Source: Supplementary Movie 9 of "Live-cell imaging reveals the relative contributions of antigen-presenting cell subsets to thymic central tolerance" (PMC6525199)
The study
The authors use two-photon microscopy of live mouse thymic slices to film thymocytes meeting antigen-presenting cells (medullary thymic epithelial cells, mTECs, or dendritic cells) while following calcium in the thymocytes as a proxy for T-cell receptor signalling.

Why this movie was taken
It extends the work from T cells with a single known receptor to a normal mixed repertoire. CD4 single-positive thymocytes from wild-type mice were labelled with the calcium dye Indo1AM and a red tracker dye, then placed on an Aire-EGFP slice with no added model antigen. Green: AIRE+ mTECs. Thymocytes are pseudocoloured by Indo1 ratio, purple (low calcium) to white (high). Lines are thymocyte paths, colour-coded for time; only cells present for more than 5 min were tracked. Single panel, maximum projection of 40 µm depth, one image every 15 s for about 15 min; clock printed. Scale bar 30 µm.

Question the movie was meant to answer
How do polyclonal CD4 thymocytes move relative to AIRE+ mTECs, and what is their calcium level as they do so?

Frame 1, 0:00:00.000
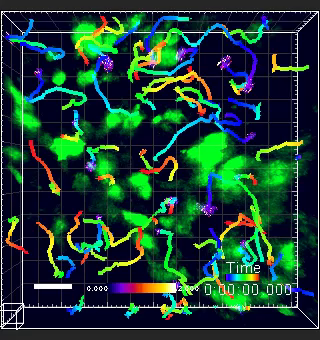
This is a slice of thymic medulla, where newly positively selected CD4 thymocytes are tested for self-reactivity. AIRE drives mTECs to express many otherwise tissue-restricted genes; they present the resulting self-peptides on MHC II themselves or pass antigen to dendritic cells, which are present in such slices but unlabelled here. From other work, any one tissue-restricted antigen is made by only 1–3% of AIRE+ mTECs (PMC10325719), so a thymocyte must visit many of them, and strong TCR engagement raises cytosolic calcium and often stops the cell (PMC3660248), a step toward deletion or regulatory T cell fate. Here the receptors are diverse and no model antigen is added, so only natural self-ligands can trigger signalling, probably in a minority of cells.

At the start, the AIRE+ mTECs form a patchy network of large bodies, some clustered, with gaps that other, unlabelled cells must fill. Close to twenty thymocytes are visible among them, mostly at low Indo1 ratio, so most are not strongly signalling; the scattered high-ratio pixels within them look like ratio noise rather than whole-cell rises. The overlaid paths already cover the whole recording: many run for tens of micrometres with turns, while a few coil tightly, some beside mTECs. This predicts mostly motile scanning with some local confinement, although overlap in a 40 µm projection does not prove contact.

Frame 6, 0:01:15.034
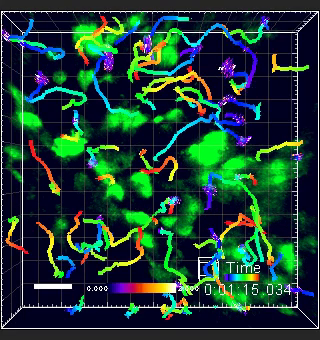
Thymocytes are crawling among largely stationary AIRE+ mTECs at quite different speeds, as expected of cells scanning a fixed stromal network. One that starts beside a faint AIRE+ body barely shifts at first, then elongates and heads along its path toward the large mTEC cluster, covering about 15 µm in 75 s (roughly 12 µm/min). Others also advance several cell lengths, and several newly visible cells have probably crawled into the imaged depth. A few hardly leave their starting positions, including one close to an mTEC.

Calcium does not follow these differences. Moving and lingering cells alike stay mostly at low Indo1 ratio, and their high pixels flicker from image to image without a sustained whole-cell rise. Slowing here therefore need not mean strong TCR signalling; adhesion, chemokine cues or tight spaces could also hold a cell, and weak or brief signals might escape detection. Departure from one AIRE+ body toward others fits serial sampling, though projection leaves actual contact unproven.

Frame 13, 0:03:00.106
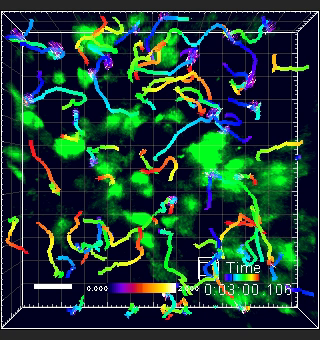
The CD4 thymocytes keep scanning, alternating pauses with runs. Beside the large AIRE+ mTEC cluster, two cells crawl toward the same spot, one after turning back along a hooked path, and they nearly meet there at about 2:15. The hooking cell carries on past the cluster, but the other halts at the cluster's upper edge by about 2:30 and stays there. Another holds its place until about 1:45, then moves off roughly 20 µm. Sharing a route probably reflects a common stromal or matrix track, though chemokine guidance could do the same.

The thymocyte that left the faint AIRE+ body crawls up to the cluster's lower edge, arriving by about 2:30, and is still there 30 s later. A further thymocyte overlying the cluster nearby has kept its place since the start. These three are the best candidates yet for contact with AIRE+ mTECs, although the projection cannot confirm it. Their Indo1 ratios show only flickering high pixels and no clear whole-cell rise, so the pauses need not involve strong TCR signalling. The other cells, moving or lingering, also stay mostly low, consistent with most polyclonal receptors finding no strong ligand here.

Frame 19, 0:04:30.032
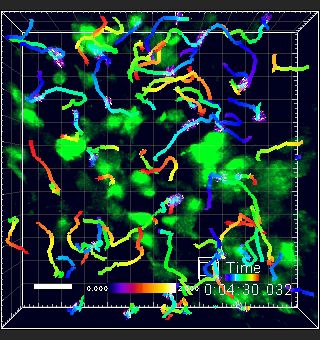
The CD4 thymocytes show both halves of the scanning cycle here: stops at AIRE+ mTECs, brief or longer, and departure. The clearest brief stop is a cell that sits at the edge of a small mTEC for about 30 s. It then leaves as a narrow, elongated body, covering roughly 25 µm in the next minute along a path toward another mTEC group. A second thymocyte lingers until about 3:30 and then runs a similar distance, and the cell that hooked past the large cluster crawls on about 20 µm. A stop this short fits a failed search for ligand, although a momentary obstruction could look the same.

Other cells stay. The thymocyte at the cluster's upper edge drifts only a few micrometres throughout. The one at the lower edge creeps about 10 µm until 3:45 and then holds its place, so its possible contact has lasted about two minutes. The cell overlying the cluster has not left, and a few away from it, including one beside a fainter mTEC, barely move. In none does the Indo1 ratio show a clear sustained rise, so staying near mTECs still appears separable from strong TCR signalling.

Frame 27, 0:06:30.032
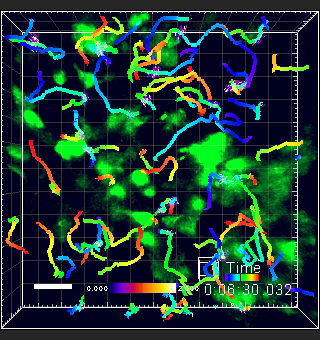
The CD4 thymocytes still mix fast searching with confinement, and several lengthy stays at AIRE+ mTECs are becoming clearer. The cell running past the large cluster covers roughly 35–40 µm in just over a minute, slows short of a smaller mTEC and is gone by 6:15, probably having crawled out of the imaged depth. Another nears an mTEC pair, stalls at its edge for about 30 s, then creeps over it, possibly sampling its surface. A third turns back along its earlier route late in the interval, as an undirected search would allow. A fourth crawls up to a bright mTEC, reaches its upper edge by about 6:15 and stops, while a second cell arrives at the same mTEC's flank.

At the large cluster, the upper-edge cell is no longer seen after about 5:00, some two and a half minutes after it stopped. The lower-edge cell barely moves, so its possible contact now approaches four minutes, and the cell beside it keeps its place as well. The lower-edge cell's Indo1 pixels remain mixed high and low, with no clear sustained rise, though a modest increase cannot be excluded. Adhesion or weak self-recognition could each hold it there. The moving cells stay mostly low.

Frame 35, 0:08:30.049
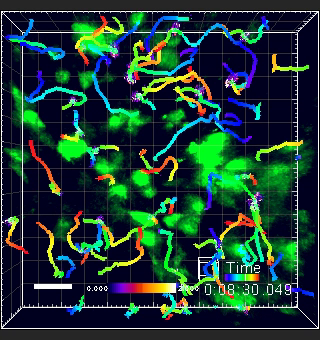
The long-staying CD4 thymocyte at the lower edge of the large AIRE+ mTEC cluster ends its visit and resumes scanning. It creeps about 10–15 µm along the edge, then leaves by 7:45 and is nearly 20 µm farther on by 8:30. Its possible contact therefore lasted roughly five minutes and was reversible, unlike a permanent arrest. Low-ratio pixels become more obvious as it leaves, but the overlapping EGFP signal blurs the colour over the mTECs, so this cannot be read as calcium falling. Weak recognition or adhesion that later released could explain the stay. The neighbour it passes on the way out remains on the cluster, as it has since the start.

Other thymocytes swap partners too. One leaves a small mTEC and covers roughly 35 µm with a brief slowdown; another, lingering until about 7:45, runs some 20 µm toward a neighbouring mTEC by 8:15. Two beside a bright mTEC still barely move. None of these shows a clear sustained Indo1 rise, consistent with mostly serial search without strong ligand. A different cell, confined within about 6 µm well away from any AIRE+ body, carries persistently more high-ratio pixels than most others. Stronger signalling at an unlabelled partner could cause this, but so could uneven dye or depth.

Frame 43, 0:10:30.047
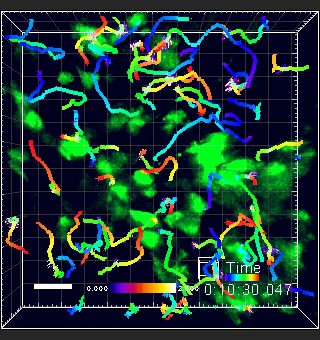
The CD4 thymocyte freed from the large AIRE+ mTEC cluster returns fully to searching. It crawls roughly 40 µm in two minutes toward another mTEC group, so the earlier stay left no lasting loss of motility. The two cells lingering beside the bright mTEC now part: one creeps off about 15 µm, while the other stays at its edge. Likely explanations are different receptors reading the same self-peptides differently, or simply different adhesion or room to move.

Elsewhere, one thymocyte runs about 30 µm through a gap between mTECs, with a second on nearly the same path, again suggesting a shared track. Two others linger well away from any AIRE+ body, so AIRE+ mTECs are not required for confinement; unlabelled dendritic cells or other stroma could be holding them.

These two stand out in calcium as well. Each keeps about a quarter of its pixels at high ratio from image to image, roughly twice the share in most other cells, while the freed cell and those near AIRE+ mTECs stay mostly low. Neither becomes uniformly high, and no rise is seen to begin with the stop, so this is at most modest signalling, perhaps at an unlabelled antigen-presenting cell; uneven dye loading or depth could look the same.

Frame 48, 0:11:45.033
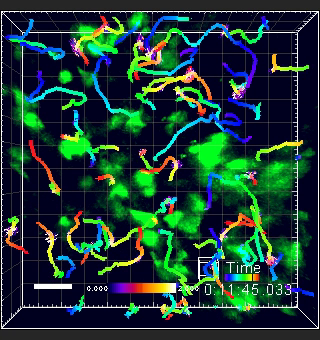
The CD4 thymocytes keep dividing their time between search and confinement, and the cell freed from the large AIRE+ mTEC cluster pauses again. It shifts only about 8 µm at the edge of its new mTEC group, then holds a compact shape for roughly 45 s. Away from the path drawn beneath it, which tints the colour, its pixels stay mostly at low Indo1 ratio, so the stop brings no evident calcium rise. A renewed stop after a five-minute visit elsewhere suggests that it remained responsive to stromal cues or ligands.

Others search actively: one moves about 15 µm along the upper-left mTEC cluster, and another crawls some 20 µm through a gap. A third comes into view around 11:00 and heads toward an mTEC, probably entering from outside the imaged depth. The cell at the bright mTEC is no longer still but slides about 9 µm along its upper edge, so it could be reading the surface while moving. The one on the large cluster barely shifts. Neither shows a clear sustained Indo1 rise, and adhesion or limited space could explain these stays as well as weak self-recognition. The two cells confined far from AIRE+ bodies keep their higher share of high-ratio pixels.

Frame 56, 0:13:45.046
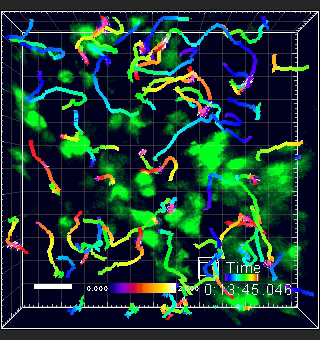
The CD4 thymocytes continue serial scanning, and the cell freed from the large AIRE+ mTEC cluster now makes a second long stay. It moves only a few micrometres at the edge of its new mTEC group throughout these two minutes, while a briefly visible neighbour moves away by 13:00. Its high-ratio pixels do not persist and low ones remain common. Repeated stops could reflect weak self-recognition below detection, or adhesion and local chemokines.

Between the mTEC groups, another thymocyte runs roughly 20 µm, most of it by 12:30, then lingers at a sharp bend, probably choosing a new direction. A third rounds a hooked path toward a nearby AIRE+ mTEC. Both cells long confined away from AIRE+ bodies creep off about 10 µm, showing that their confinement was reversible. One of them plainly keeps its raised share of high-ratio pixels while crawling, so that raised ratio goes with the cell rather than with stopping. The thymocyte on the large cluster stays put, with no clear sustained Indo1 rise.

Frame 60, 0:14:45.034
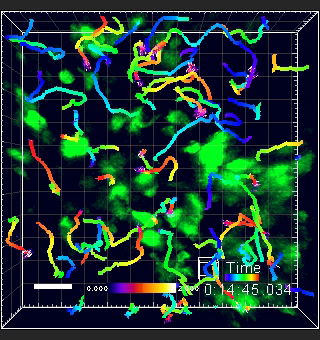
The CD4 thymocytes end the recording as they began, still scanning. The cell on the hooked path reaches a nearby AIRE+ mTEC, slows above it between about 14:00 and 14:30, then slides roughly 7 µm along its upper edge in the last 15 s, possibly a brief surface check. The cell that paused at the sharp bend reverses and crawls about 15 µm back between the mTEC groups, so the pause was reorientation rather than arrest. Another covers about 10 µm away from any AIRE+ body, and a cell confined in a gap between mTECs since the start reaches the edge of one.

The lingering cells differ: one at a bright mTEC creeps about 5 µm along it, one on the large cluster shifts only a few micrometres, and one away from AIRE+ cells stays put. High-ratio pixels flicker in most cells, moving or not, but stay more abundant in one that is crawling far from any AIRE+ body.

Over 15 minutes, then, polyclonal CD4 thymocytes mostly ran between short visits to AIRE+ mTECs, a few stayed for minutes, and none of these stays came with a clear sustained calcium rise, consistent with strong self-ligands being rare. Brief or weak signals, and actual contact, remain unresolved.

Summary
CD4 thymocytes survey the medulla by crawling from one stromal cell to the next, testing their diverse receptors against self-peptides. AIRE+ mTECs formed a largely stationary network, and most thymocytes moved through it in alternating runs and pauses: typical net progress was about 5 µm in a minute, with a tenth of one-minute steps above 14 µm and the fastest run above 25 µm. Visits to AIRE+ mTECs ranged from about 30 s, as at a small mTEC before 4:30, to many minutes. One cell reached the lower edge of the large mTEC cluster by 2:30, stayed about five minutes, left by 7:45, crawled some 40 µm by 10:30 and then stopped for about three minutes at another mTEC group. Another settled at a bright mTEC at about 6:15 and slid some 15 µm along it over roughly eight minutes. A third stayed on the large cluster throughout, drifting only about 13 µm. Indo1 ratios stayed mostly low, without a clear sustained rise at any of these stays. Two cells confined well away from AIRE+ bodies were exceptions, with a persistently larger share of high-ratio pixels. This is consistent with strong self-ligands being rare, although adhesion, chemokines or tight spaces could equally explain pauses.

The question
The movie answers partly. Polyclonal CD4 thymocytes mostly move past, between and briefly alongside AIRE+ mTECs, with reversible stops and a few long stays. Frames from 3:30–4:30 show a brief stop and departure; 2:30–7:45 show a long stay and release; 10:45–13:45 show that cell's second stay. Calcium is mostly low: away from paths and EGFP, about 12% of pixels in a typical thymocyte are at high ratio. Measured the same way, the paper's companion movies of OT-I thymocytes on AIRE-reporter slices give about 37% with ovalbumin and 21% without, though a different cell type and display settings make this only a rough calibration. Cells staying at AIRE+ mTECs are no higher than cells on the move. In other work, cognate peptide brought calcium flux and arrest, whereas autoreactive thymocytes meeting a tissue-restricted antigen kept moving within confinement zones (PMC3660248), so slow movement without a strong calcium rise does not exclude recognition. Brief or weak signals remain possible, because pixel noise, EGFP overlap and time-tinted paths obscure the ratio. The 40 µm projection leaves contact unproven, and the movie cannot establish how rare self-recognition is.

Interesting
1. A few thymocytes stayed for minutes at AIRE+ mTECs without a calcium rise: one for the whole recording on the large cluster, one for about eight minutes sliding along a bright mTEC, and one making two stays separated by a fast run (2:30–13:45). They might be weakly self-reactive, or simply more adhesive. Confidence is high for the stays, low for the cause. Test by repeating with MHC II blockade and a Nur77 reporter, scoring contacts in 3D.

2. Two thymocytes confined well away from AIRE+ bodies kept about a quarter of their pixels at high ratio, twice the usual share (6:30–12:30 in one; from about 8:30 to the end in the other, which kept it while crawling off). Other confined cells stayed low. Signalling at unlabelled dendritic cells or AIRE-negative mTECs could explain this, but so could uneven dye loading or depth. Confidence is moderate for the difference, low for the cause. Test with a CD11c reporter alongside Aire-EGFP, then deplete dendritic cells, and normalise each cell to its ionomycin and calcium-free ratios.

3. Different thymocytes used nearly the same routes beside the large cluster (around 2:15) and through an mTEC gap (around 10:30). Stromal or matrix tracks, or chemokines, could guide them. Confidence is moderate for route sharing, low for the mechanism. Test by labelling stroma, matrix and vessels, comparing paths with randomized ones, and blocking CCR7 or CCR4.

